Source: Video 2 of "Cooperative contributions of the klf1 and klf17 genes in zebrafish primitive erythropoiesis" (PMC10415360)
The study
The authors use CRISPR–Cas9 to make zebrafish lacking the transcription factor genes klf1, klf17 or both. Both genes are expressed in the intermediate cell mass, where the embryo's first (primitive) red blood cells are produced. They ask what these genes do in early blood development.

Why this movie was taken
It is one of four matching movies of blood circulation in the trunk at 48 hours postfertilization (wild-type, klf1 mutant, klf17 mutant, double mutant). This one shows a live klf1 mutant. The mutant allele (uy19) has a 35-base-pair deletion, so the protein lacks most of its C-terminal domain, including the three zinc fingers. It is a single transmitted-light view with no fluorescent marker; most circulating blood cells at this age are primitive red blood cells. For imaging, larvae were anaesthetised with tricaine and mounted in methylcellulose. There is no printed clock or scale bar, and the frame interval is not stated. The file has 39 frames.

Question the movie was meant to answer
What does blood circulation in the trunk look like in an embryo lacking functional klf1?

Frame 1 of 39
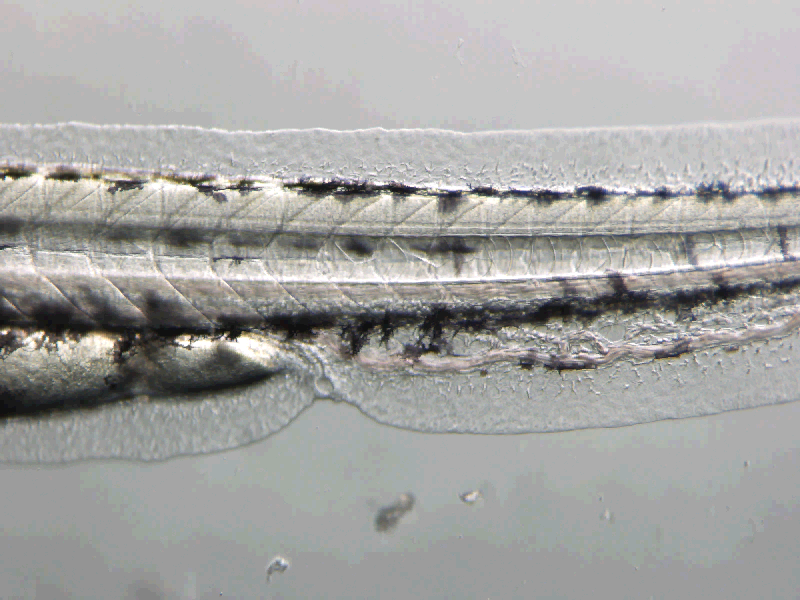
This is the trunk–tail junction of a live klf1 mutant, head end toward the yolk extension, with the vent marking where the tail begins. Muscle segments flank the notochord, whose large vacuolated cells stiffen the body. In zebrafish of this age, the heart drives blood tailward through the dorsal aorta just beneath the notochord. It returns through the caudal vein and its plexus, near the ventral fin fold, with side branches climbing between the segments. Most circulating cells are primitive erythrocytes born in the intermediate cell mass. Klf1 is a zinc-finger activator of erythroid genes, including globins in other vertebrates; without its fingers, this protein probably cannot bind DNA. The movie therefore asks whether red cells still form, enter the vessels and circulate.

The body plan looks intact, with regular segments, a straight notochord and well-developed melanophores. The caudal vein is an open, continuous channel holding lengthwise-streaked, faintly tinted material, and a similar streaked band lies under the notochord. This suggests that erythrocytes fill both main vessels and carry some haemoglobin, the streaks probably being cells blurred by motion. One frame cannot prove flow, and neither cell number nor haemoglobin level can be judged without the wild-type movie.

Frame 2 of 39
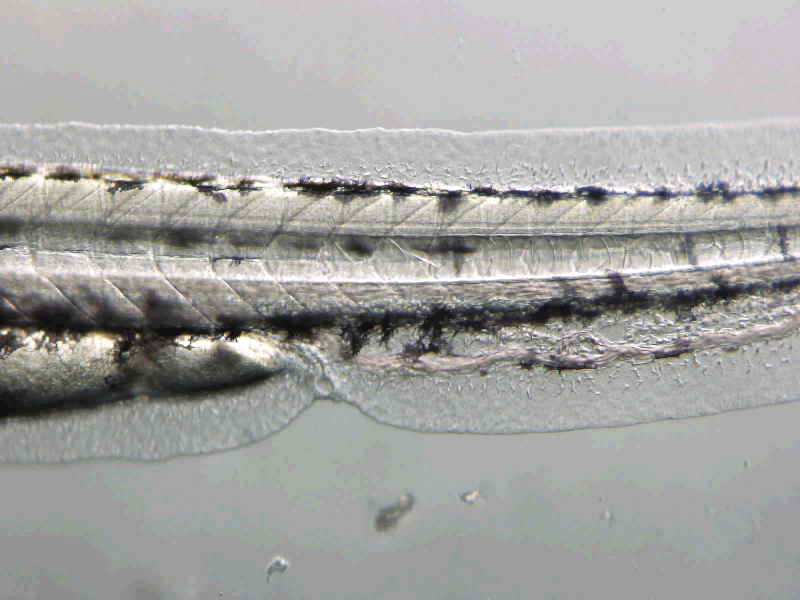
Blood is moving through this klf1 mutant's trunk: the streak pattern in the aorta beneath the notochord and in the caudal vein is redrawn between the two frames, while the segment boundaries, notochord cells, melanophores and fin fold stay in place. Body movement or drift would have shifted those landmarks too, so the change most likely comes from erythrocytes replacing one another inside the vessels. This strengthens the earlier reading of the streaks as cells blurred by motion.

The aortic streaks look coarser and more separate now than a frame ago. The cells may have slowed between heartbeats, giving shorter blurs, or a sparser group may be passing; two frames cannot separate these. The vein stays continuously filled and tinted, so cells are reaching the return path. In these two main vessels cells cannot be matched between frames, so direction and speed remain unmeasured there. In the slower intersegmental vessels they can: above the vent, a packed file of cells hardly moves at all, so flow is unequal among branches. So far, loss of Klf1's zinc fingers has not prevented blood cells from forming and entering circulation.

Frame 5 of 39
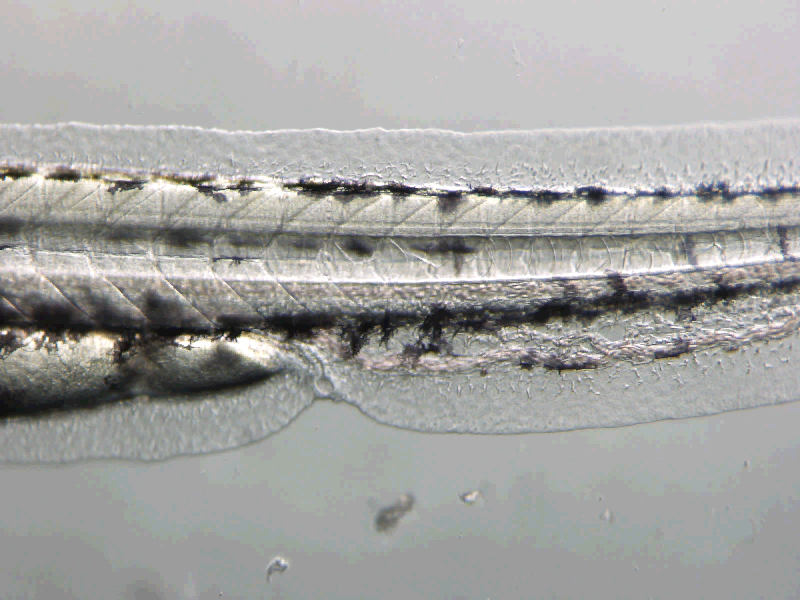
Blood is slowing in both main vessels, probably as the push from one heartbeat fades. Over these frames the aortic streaks shorten until, beneath the notochord, many small separate grains appear; the caudal vein's smooth streaks also break into closely packed, cell-sized grains. Slower erythrocytes travel less during each exposure, so their blurs shrink toward the shape of single cells. The aortic grains can now be matched between frames: they shift tailward, and the distance covered per frame falls by about half. The aorta stays crowded meanwhile, so slowing explains the change better than the sparser group of cells I left open earlier.

The vein still looks smooth after the aortic streaks have begun to coarsen, perhaps because capillaries and compliant vessel walls delay and soften the pulse before it reaches the return path. Intersegmental vessels carry cells too: in one over the yolk extension single cells climb dorsally, whereas the packed file above the vent barely moves. This is one slowing phase, not yet a measured rhythm, and tricaine may itself depress the heart. The resolved cells confirm that this klf1 mutant carries numerous circulating blood cells, and the vein's faint tint persists, consistent with some haemoglobin.

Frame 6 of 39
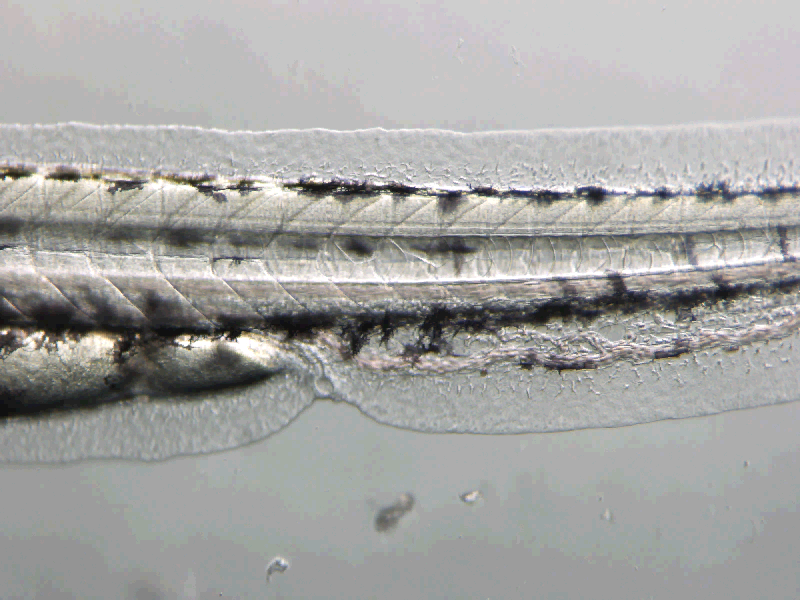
The heart has probably just ejected its next stroke, because the aortic blood has sped up abruptly. The separate grains beneath the notochord in the last frame are now drawn into long, fine, lengthwise streaks along the visible aorta, as erythrocytes travel many cell lengths during one exposure. Slowing took several frames, whereas this acceleration took a single frame interval, as expected if ventricular ejection is brisk and the pressure then decays gradually.

The caudal vein has not followed: its cells are still short, packed grains near the vent. Focus or exposure would have altered both vessels, so the difference lies in the flow. The vein also lagged during slowing, which supports a pulse delayed and softened on its way through the tail vessels. One slow-to-fast turn fits a heartbeat but does not yet show a regular rhythm. This klf1 mutant's heart can evidently still drive a cell-rich, faintly tinted column of blood through the aorta.

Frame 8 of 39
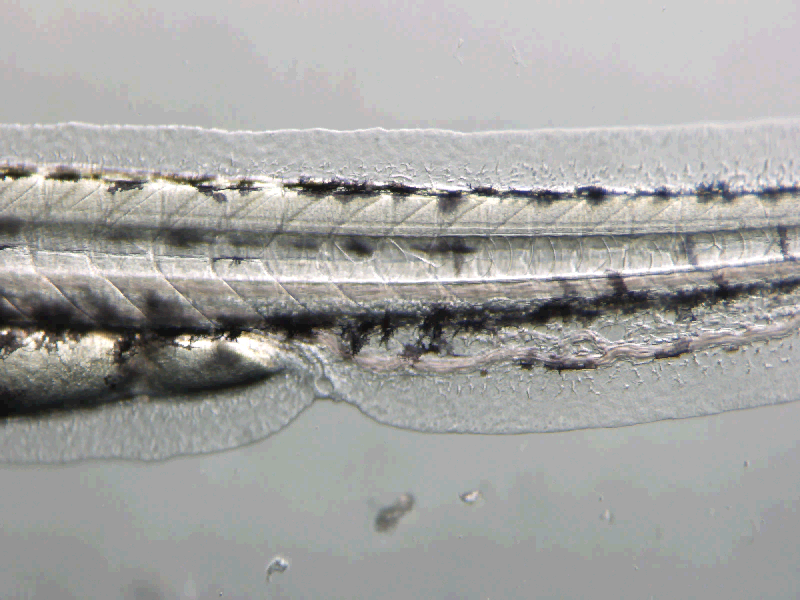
The pulse that sped up the aorta has now reached the venous return. Erythrocytes in the caudal vein, still short, packed grains at the last note, are partly smeared one frame later and by now blend into smooth lengthwise streaks from the tail to the vent. The connected channel of the plexus just above the vein smooths too, so the acceleration extends beyond a single vessel. The aortic cells stay finely streaked throughout, so both main vessels are now fast together.

The vein therefore trails the aorta by roughly one to two frames during acceleration, as it did during slowing, and it speeds up more gradually. This strengthens the idea of one heartbeat delayed and softened by compliant vessels and small connecting channels. The unseen frame interval prevents converting the lag into time. In this klf1 mutant, the arterial push evidently carries through to the venous side, where the cell column remains continuous and faintly tinted.

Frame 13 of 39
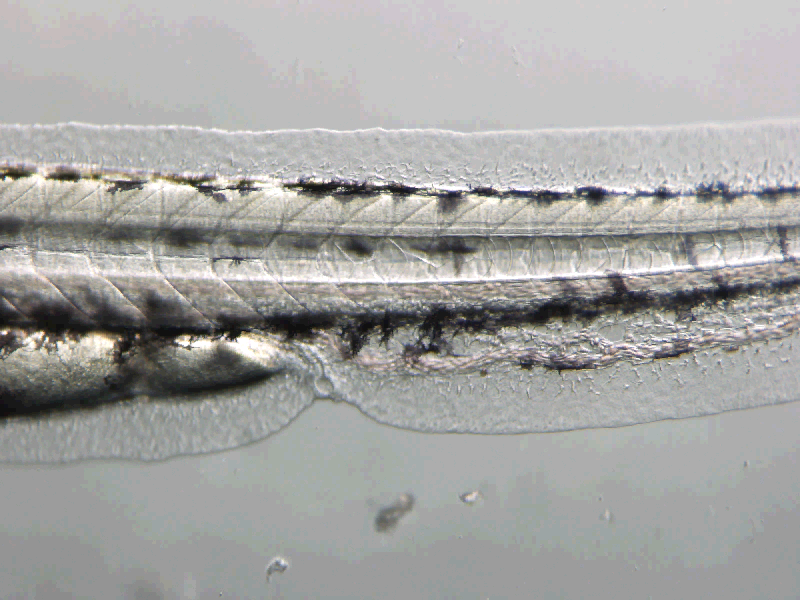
The circulation has run down a second time, probably as the same heartbeat's pressure decays, and the next stroke is already arriving. The aortic erythrocytes lose their long streaks first, coarsening and then shortening to dashes and grains beneath the notochord by frame 12, while shifting tailward by less each frame. The caudal vein slows half a frame to a frame later and is now at its grainiest, with short, closely packed cells lying several abreast, as in the plexus channels above it.

In the aorta the trend has just reversed. Over the yolk extension the cells are drawn into streaks again, farther tailward they are only partly lengthened, and near the end of the view they are still dashes and grains. The surge probably travels down the aorta from the heart and has been caught part-way along. A uniform change of focus or exposure would not produce that gradient.

The order, aorta before vein, and the gradual pace of slowing repeat the first run-down. The klf1 mutant's venous column still looks crowded, continuous and faintly tinted, with no obvious cell-free gaps, so slowing rather than loss of cells explains the grains.

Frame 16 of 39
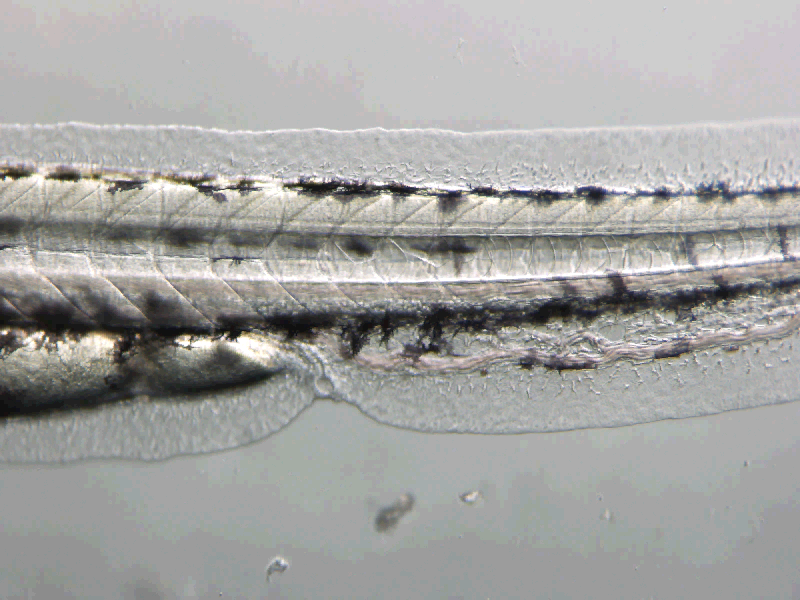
The heart's next stroke, which had begun to enter the aorta at the last note, has now carried through to the venous return. The erythrocytes beneath the notochord are in long, fine streaks along the whole visible aorta by frame 14, then stay fast. The caudal vein's cells are only partly smeared at that point; a frame later they merge into smooth lengthwise bands, along with the plexus channel looping above them. The venous lag of about one to two frames for full smoothing therefore repeats.

This aortic acceleration began about seven frames after the previous one, giving a first estimate of one cardiac cycle, although two strokes cannot establish regularity and the unknown frame interval rules out a heart rate. The packed file of cells in the intersegmental vessel above the vent, almost still before the stroke, now jumps ventrally, so that side branch is also driven by the pulse and probably drains toward the vein.

As blur averages out the cell edges, the venous column's faint tint becomes easier to see, consistent with haemoglobin in these klf1-mutant erythrocytes; its amount has not necessarily changed. Both main columns remain continuous, so the mutant's blood is again driven through the trunk loop.

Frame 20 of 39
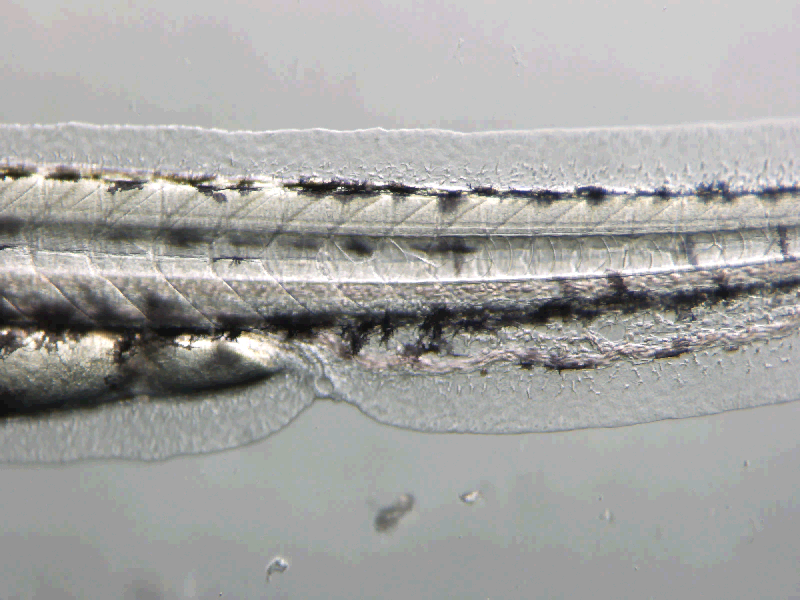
The mutant's circulation is in its third run-down, most likely the diastolic phase of the beat that had just accelerated the aorta. The aortic erythrocytes stay streaked, if slightly coarser, for one more frame, then shorten to dashes and finally appear as separate grains several abreast beneath the notochord. As they resolve, these cells shift tailward by less in each frame, so they are slowing but not stopped. The caudal vein keeps its bands until the aorta is already dashed, and only now breaks into packed, short cells, most clearly toward the tail.

Granular aortic blood has now followed each fast phase, at about frames 5, 12 and 20. That spacing of seven to eight frames agrees with the roughly seven frames between the last two strokes and makes a fairly regular heartbeat more likely than random flow changes. The gradual decay probably reflects blood draining onward through the small tail vessels as arterial pressure falls.

The slowed aortic cells remain densely packed in this klf1 mutant, again arguing against severe red-cell loss. Density alone says nothing about their maturity or globin content.

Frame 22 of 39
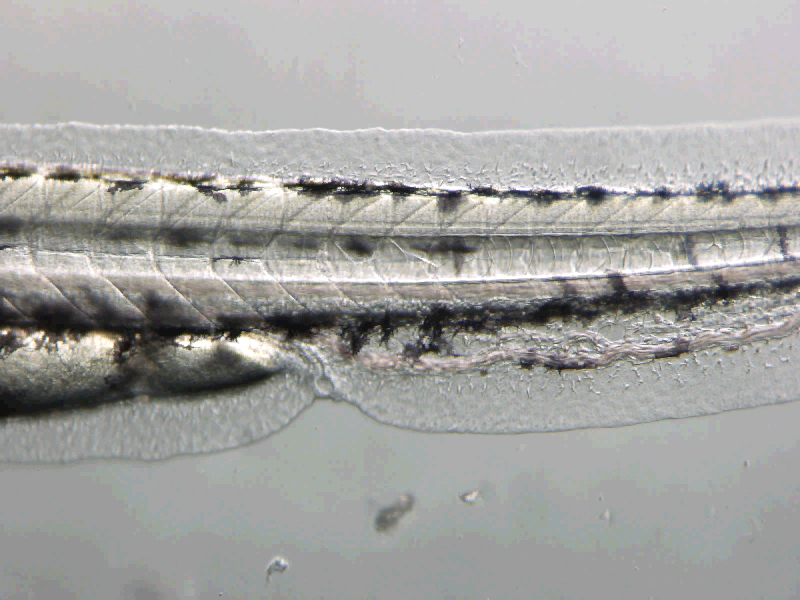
The heart has probably delivered its third stroke of the movie. The aortic erythrocytes, separate grains at the last note, are drawn into long, fine streaks one frame later and stay fast now. This acceleration comes about eight frames after the last one began, against about seven before, so the two intervals match to within roughly one frame. A fairly regular heartbeat is now well supported, although a rate in beats per minute still needs the frame interval.

The caudal vein again responds late: its cells are still short and packed when the aorta accelerates. Now they merge into smooth bands toward the tail while staying mottled near the vent. That unevenness suggests that the pulse enters the vein from the tail end and moves headward. The cells themselves agree: the mottled grains tailward of the vent shift headward from frame to frame, opposite to the tailward shift seen in the aorta, as expected for venous return. The klf1 mutant's cell column stays continuous in both vessels, so each stroke still drives a well-filled circuit.

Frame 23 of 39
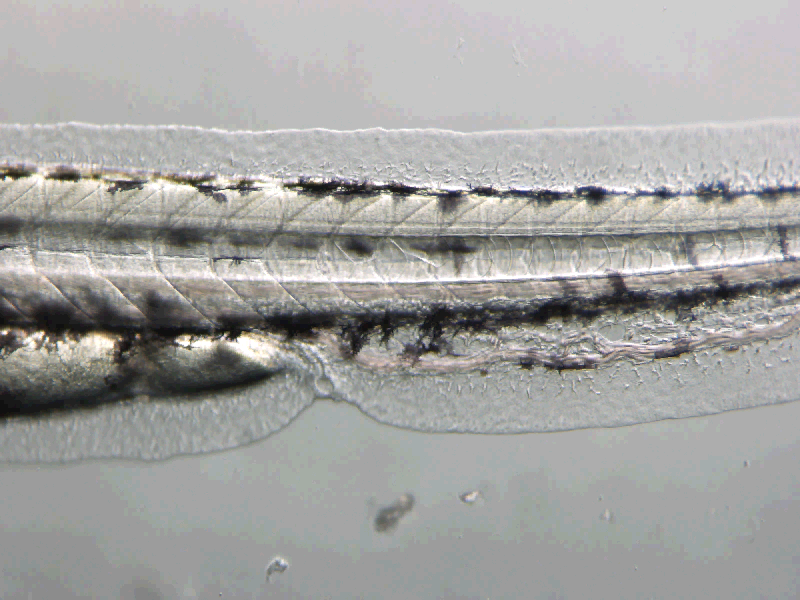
The third pulse has now carried through the whole visible venous return. Erythrocytes in the caudal vein just behind the vent, still mottled one frame ago, have merged into smooth lengthwise bands that join those already present farther tailward. The plexus channel that loops into the vein is smoothly streaked as well. Fast flow therefore appeared at the tail end first and beside the vent a frame later, which supports the headward spread suggested in the last note. A wider or deeper vessel near the vent, where cells would move more slowly and blur later, could produce the same order.

The aortic cells are still drawn into lengthwise streaks, perhaps slightly coarser than before, so arterial flow is still fast, and any early decay is too small to call. With blur averaging the cells, the mutant's venous column again looks continuous and faintly pinkish up to the vent, consistent with haemoglobin-bearing cells returning toward the heart.

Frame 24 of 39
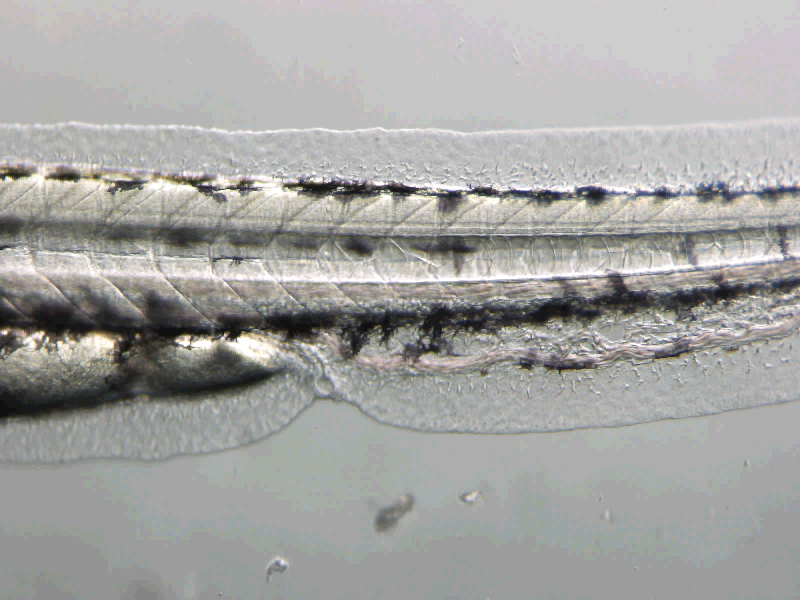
The heart's third push is probably starting to fade in the aorta while the venous return is still fast. Erythrocytes beneath the notochord now form somewhat coarser, more separate streaks than a frame ago, most clearly above and tailward of the vent, so the possible early decay in the last note looks more likely. The streaks are still elongated rather than grains, which means the cells have slowed only a little. Across one frame interval the difference is small, and the coming frames must confirm it.

The caudal vein keeps its smooth, lengthwise bands from the tail to the vent. This fits the order of the earlier run-downs, aorta before vein, with compliant vessels and the plexus probably still passing on blood from the last stroke. The klf1 mutant's venous column stays continuous and faintly pinkish, with no sign of stalling or cell-free gaps.

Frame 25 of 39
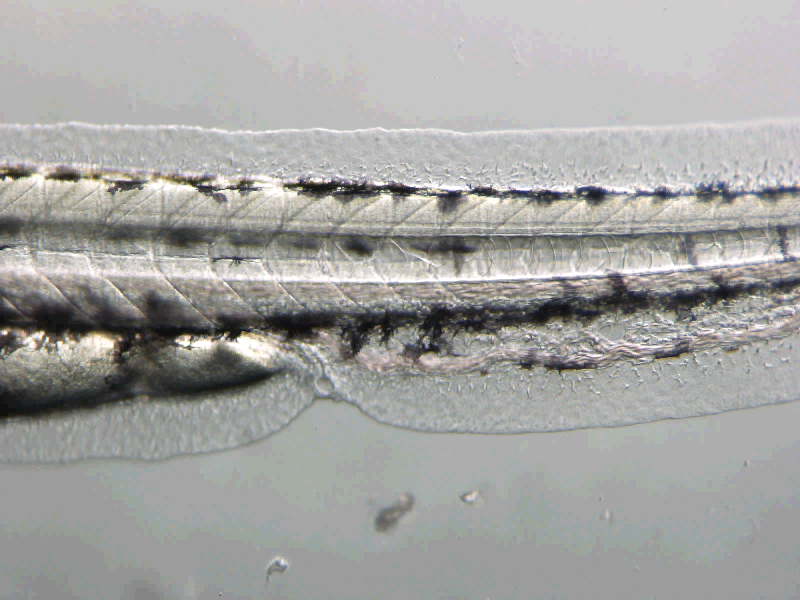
The aortic run-down is now confirmed: the erythrocytes beneath the notochord, still in elongated streaks one frame ago, have shortened into dashes along the visible aorta, with some short enough to suggest single cells. Arterial pressure is probably falling after the third stroke. The dashes appear about four frames after the abrupt acceleration, so this beat again rises quickly and decays gradually.

The caudal vein remains streaked lengthwise from the tail to the vent, but its bands look slightly rougher and less even, which may be the first sign of its own slowing. It has not broken into packed grains, so the vein still trails the aorta, as in the earlier run-downs. If the seven- to eight-frame spacing holds, the next stroke should arrive around frames 28 to 29.

With less blur, the mutant's aortic column still looks crowded across its width, again favouring slowing over a thinner stream of cells.

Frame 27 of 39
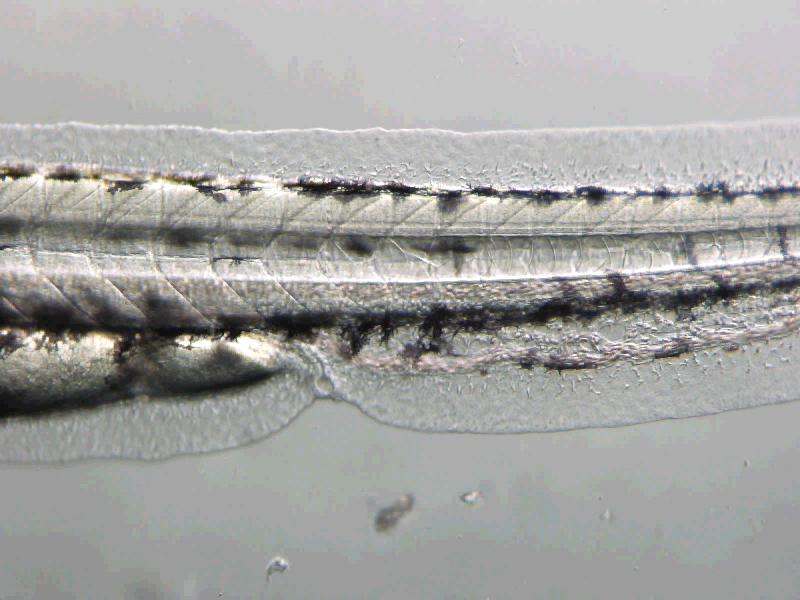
The klf1 mutant's circulation has reached the slow end of its fourth run-down, probably late in diastole, just before the next stroke. The aortic erythrocytes shorten from dashes to separate grains several abreast beneath the notochord over two frames, with no sudden step. They keep shifting tailward throughout, by less in each frame. The caudal vein follows: its bands are only roughened one frame after the aorta was clearly dashed, and now they break into short, packed cells. Near the vent these look mottled, while farther tailward and in the plexus they remain somewhat elongated, so the vein has slowed without visibly stalling.

The roughening I tentatively read last time as early venous slowing is therefore confirmed. Grainy aortic blood has now returned at about frames 5, 12, 20 and 27, which strengthens the case for a steady heartbeat and keeps frames 28 to 29 as the expected time of the next stroke. Even at low speed, both vessels stay crowded with cells, so the mutant shows no obvious severe red-cell shortage, though subtler deficits need the wild-type movie.

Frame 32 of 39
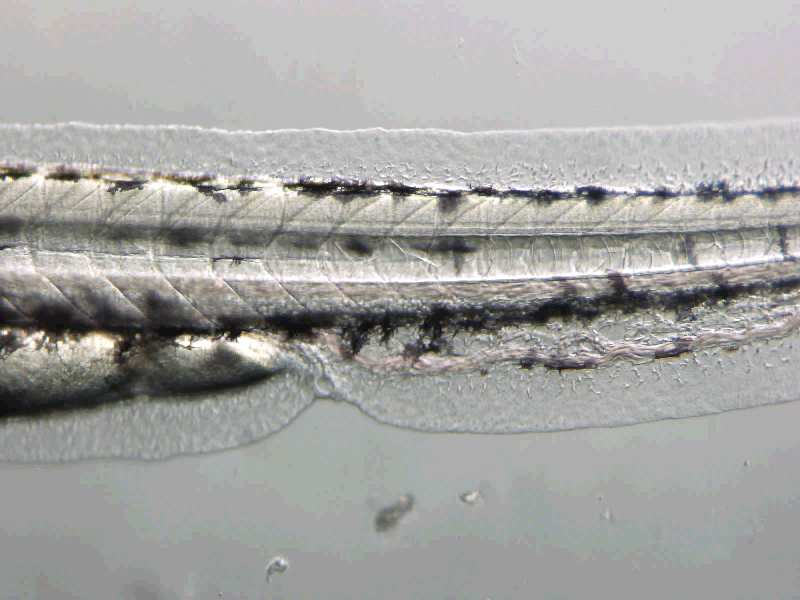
The expected fourth stroke has arrived, and its pulse has passed through to the venous return. At frame 28 the aortic erythrocytes over the yolk extension are already drawn into streaks while those toward the tail are still dashes; by frame 29 the whole visible aorta is streaked. This head-to-tail order repeats the one seen at the second stroke and fits a surge travelling down the aorta from the heart. The timing falls within the predicted window and keeps the spacing at seven to eight frames, so a regular heartbeat remains the best explanation, even without a clock to give its rate.

The caudal vein is still at its grainiest as the aortic surge begins, then smears and merges into smooth bands over about three frames, along with the looping plexus channel. The cells filed in the intersegmental vessel above the vent, which creep between beats, move ventrally fastest around frames 30 to 31, later than the aorta. The venous bands now extend to the vent, while the aortic streaks look slightly coarser, perhaps the start of arterial run-down.

The klf1 mutant's faintly tinted venous column remains continuous. Repeated filling shows sustained circulation, but does not test whether its erythrocytes mature normally.

